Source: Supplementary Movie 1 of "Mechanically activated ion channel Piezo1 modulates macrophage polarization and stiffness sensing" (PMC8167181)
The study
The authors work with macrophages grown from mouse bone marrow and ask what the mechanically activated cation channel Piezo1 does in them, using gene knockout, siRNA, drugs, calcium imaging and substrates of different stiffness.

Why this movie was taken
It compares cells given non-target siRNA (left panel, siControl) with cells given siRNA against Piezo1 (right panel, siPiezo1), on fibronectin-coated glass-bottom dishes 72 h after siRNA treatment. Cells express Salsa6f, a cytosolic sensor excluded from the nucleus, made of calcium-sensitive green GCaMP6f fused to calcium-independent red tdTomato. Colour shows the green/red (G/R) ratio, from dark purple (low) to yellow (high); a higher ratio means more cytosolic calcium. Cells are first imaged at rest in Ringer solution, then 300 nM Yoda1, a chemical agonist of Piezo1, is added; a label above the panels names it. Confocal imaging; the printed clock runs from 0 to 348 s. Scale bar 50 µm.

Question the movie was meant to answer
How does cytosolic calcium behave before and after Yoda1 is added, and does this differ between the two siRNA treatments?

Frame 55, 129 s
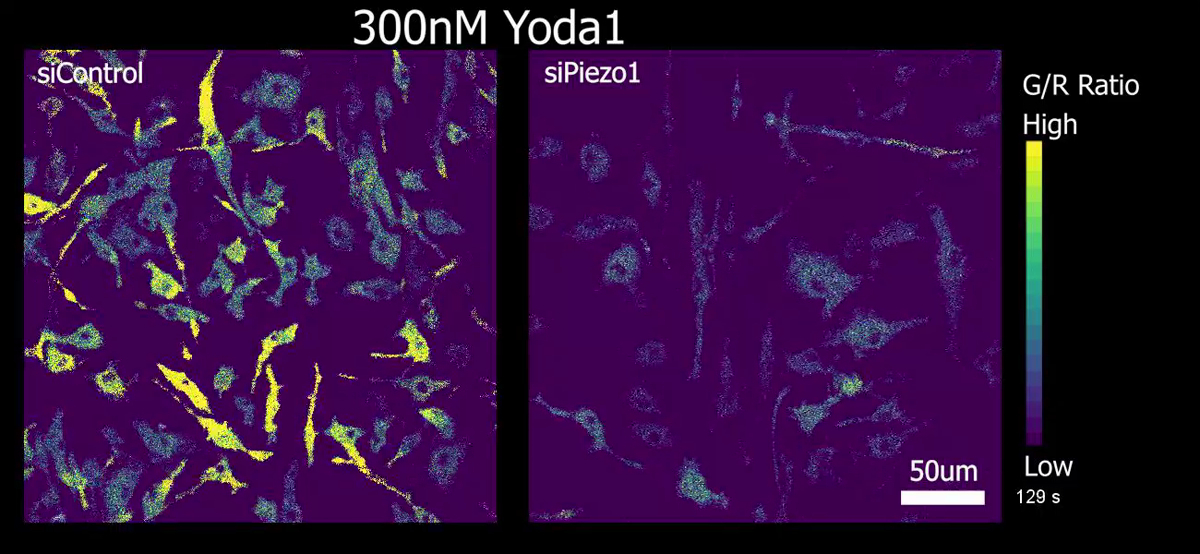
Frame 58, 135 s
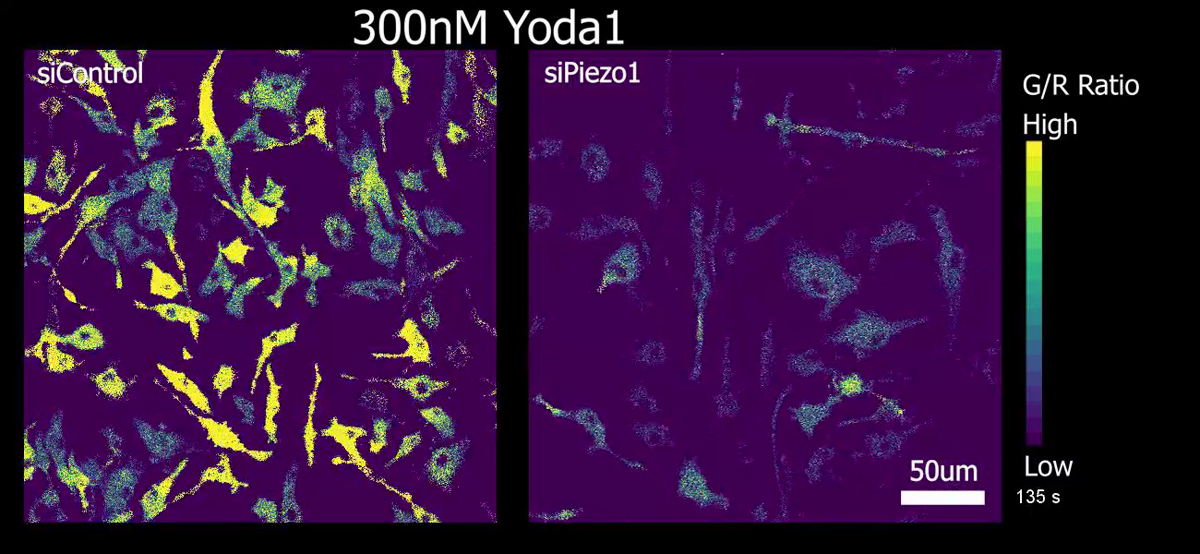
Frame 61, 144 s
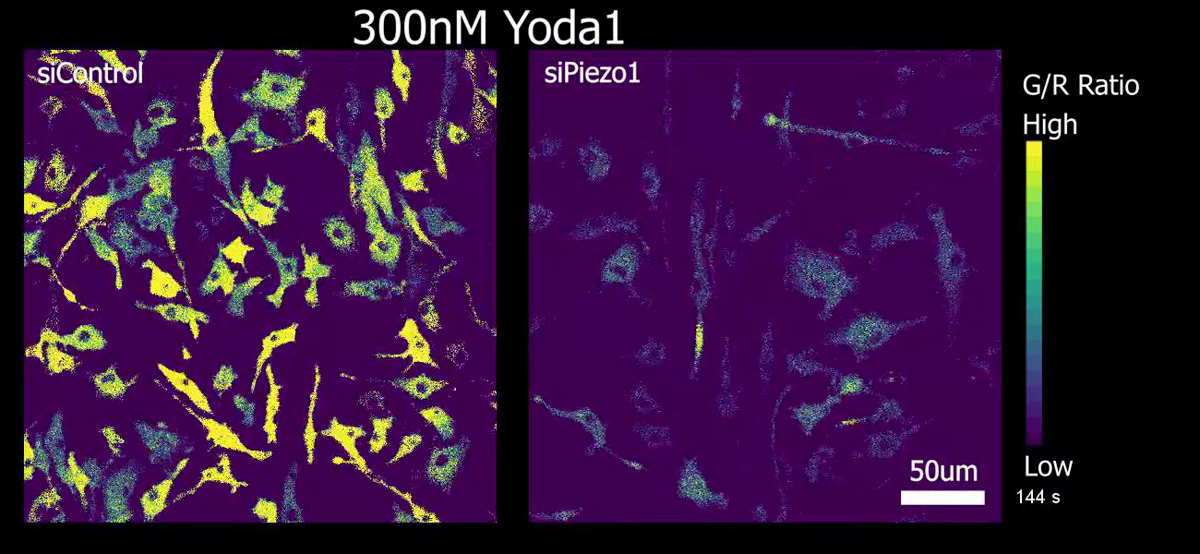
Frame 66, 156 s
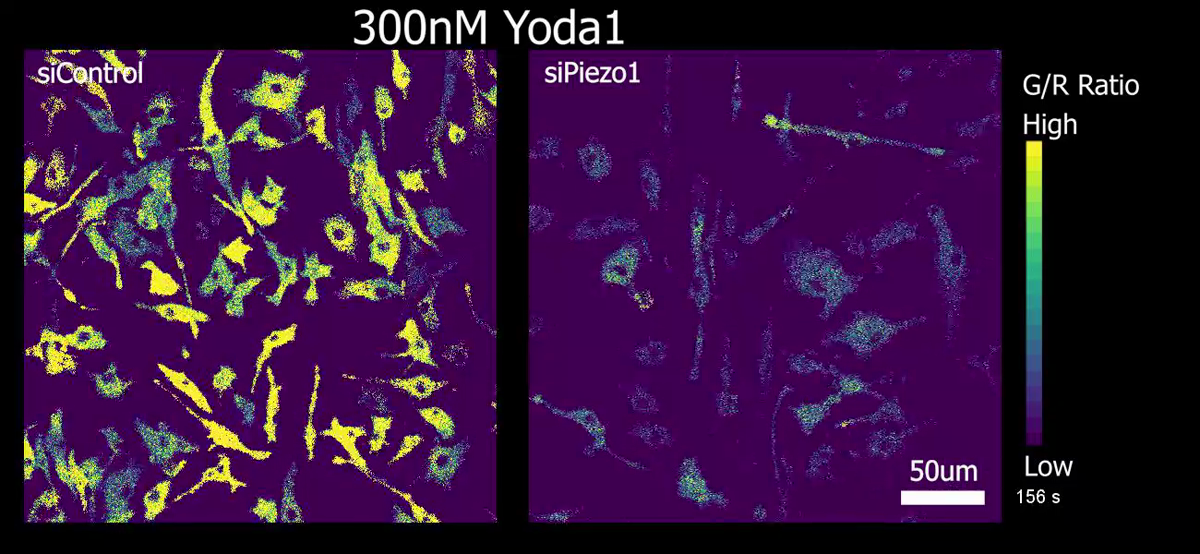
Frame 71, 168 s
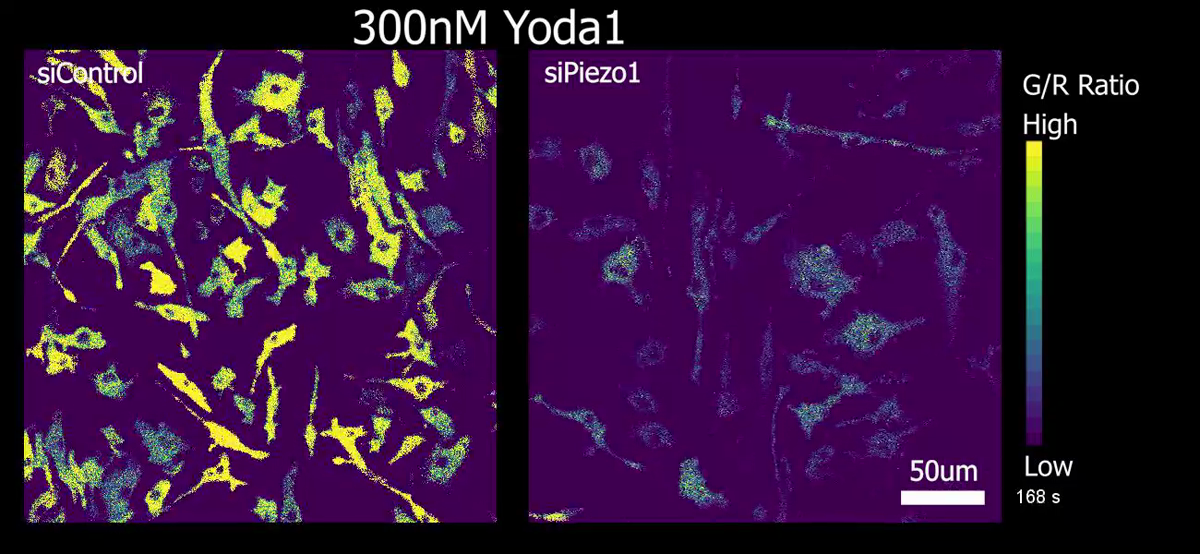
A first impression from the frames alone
Rank reversal: some of the slowest control responders become the most sustained, while small fast responders adapt. Frames: the star-shaped and small polygonal cells are at the Salsa6f ceiling by about 135 s, but from about 234-243 s they are mostly intermediate, with a brief star-cell refill near 336 s. The diagonal cell and the round-bodied cell are mostly low to intermediate until about 168-186 s. They climb by about 207-228 s and are among the brightest cells at 348 s, against the falling population average. The pattern is not universal: an oblique lower cell fills early and stays high for a long time. Inference: a smooth population average may hide at least two kinetic classes, fast-adapting and slow-integrating. They could differ in surface-to-volume ratio, Piezo1 density, pump capacity or store-operated entry recruited late. The left cells touch one another, so local coupling or late agonist access could also explain their shared timing.

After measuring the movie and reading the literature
Some macrophages fill late, from one end
After a Piezo1-opening drug, 6 of 56 macrophages in one field filled with calcium clearly at one end before the other, but how fast a cell responded did not predict, across 65 cells, how high its calcium stayed.

Opening Piezo1 with Yoda1 floods control macrophages with calcium, and the paper summarises this as a field average that peaks quickly and then declines (Fig. 2e). The first reader saw two slow cells on the left end among the brightest while quick central cells faded, and proposed two kinetic classes.

First, what could not be tested: the ratios are capped and there is no blocker, calcium-free step or boundary marker, so no mechanism can be shown.

The two cells are real: 35th to first, and 53rd to 14th, of 65. Drift is negligible and siPiezo1 cells barely respond. The contrast is weaker than described. Of six small central cells only two hit the ceiling early; those two end level with the round cell, and another ends above it.

Across 65 cells there is no reversal. Time to half-rise does not predict late calcium (rho 0.02), and early and late levels are not inversely related (0.13); a strong injected reversal was recovered. Slow cells do retain more at the end of the movie (p 0.012), but not 60-120 s after their own rise, so late arrivals have had less time to decline. Several results go the other way: without cells capped early rho is 0.38, and some 150 s comparisons are positive. Late level also follows cell area, resting ratio and, weakly, left-right position. On gels the link was not significant in any of eight sets.

The left cells look slow partly because they fill in stages. The diagonal cell's left lobe fills by about 138 s, its right arm at about 180-220 s; part of the round cell's process lights at 124-129 s, its body after about 175 s. Counted over the field, the two ends differ by at least 15 s in 11 of 56 cells, against 3 of 56 across the short axis and about 2 expected by chance; 6 of 56 pass a stricter test. Of those six, four end level and two reversed. A long cell with one visible nucleus shows it best, yet its order flips back at the end. In Movie 5 only 2 of 59 pass, a weak repeat. Some cases may be touching cells.

The paper drew whole-cell regions because it took Yoda1 responses to be global. In a minority of cells here they become global only gradually. Uneven calcium under Yoda1 is already reported in myoblasts (PMC10741634), so this is a new case of a known kind. The two-class idea is not supported; why one end leads is untested.

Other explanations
1. Two kinetic classes, fast-adapting and slow-integrating (about 12%). For: the named pair; the exclusion result; two components fit log half-rise slightly better (BIC 110.8 vs 117.4), which skew can give. Against: retention fits one component (-13.5 vs -6.0), fast cells span 0.05-0.8, no repeat in Movie 5.
2. Position or late agonist access (about 8%). For: left cells end higher (rho -0.26, p 0.036; retention -0.29, p 0.017); half-rise is weakly clustered (Moran 0.18, p 0.019). Against: x and y do not predict half-rise (-0.04); parts of the same two cells respond at 124-130 s.
3. Local coupling between touching cells (about 5%). For: clustering; neighbours in the left group rise in turn at about 156-196 s. Against: near-pair fluctuations barely more alike (r 0.11 vs 0.06).
4. Display artefact as main cause (about 10%). The cap delays the field mean's peak to about 190 s against 2.6 min in the paper's uncapped trace. It cannot create a late rise in uncapped cells. Drift excluded.
5. Late store-operated entry or pump differences: untestable here.
6. For staged filling: two abutting cells taken as one. Not excluded in the diagonal cell, top46 or the dim cells; unlikely in the long single-nucleus cell.

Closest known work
Nearest: PMC10741634 (opened, passages). In migrating myoblasts 0.5 µM Yoda1 raises calcium mainly at the front, lost with Piezo1 siRNA; Piezo1 clusters polarise to the front. Same: uneven calcium within a cell under Yoda1. Differs: cell type; front/centre ratio, not a time course. Left as new: tens-of-seconds staged filling in a minority of macrophages.
PMC5747524 (opened, passages): Salsa6f T cells, 15 µM Yoda1, average with superimposed single-cell traces; heterogeneity discussed for TCR stimulation. Differs: no latency-retention or within-cell analysis in the passages read.
PMC6685976 (opened, passages): spontaneous local Piezo1 flickers; restricted calcium diffusion keeps the signal near the channel. Differs: brief, no Yoda1 found.
PMC8167181 (opened): same data, averages and peaks, calls the response global.
Search only, not opened: PMC9199162, PMC9868579. Eight searches, titles and abstracts only, found no Yoda1 latency-versus-retention study in macrophages.

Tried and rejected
Automatic watershed merged and missed cells; replaced by hand seeds and bright cores. First Movie 5 window ran into the 5 µM step; redone per dose. Local thickness as cause of latency: medians 131-138 s across widths, rho 0.10. First within-cell test (11 of 57 vs 2 of 57) split one long cell in two; repeated with it merged, 20 random splits per cell and a short-axis control. My earlier reading that the early half of the long cell fades first and stays lower was dropped: the order flips back after 330 s. Nucleus as barrier: suggestive in kymographs, no comparable paper found, untested.

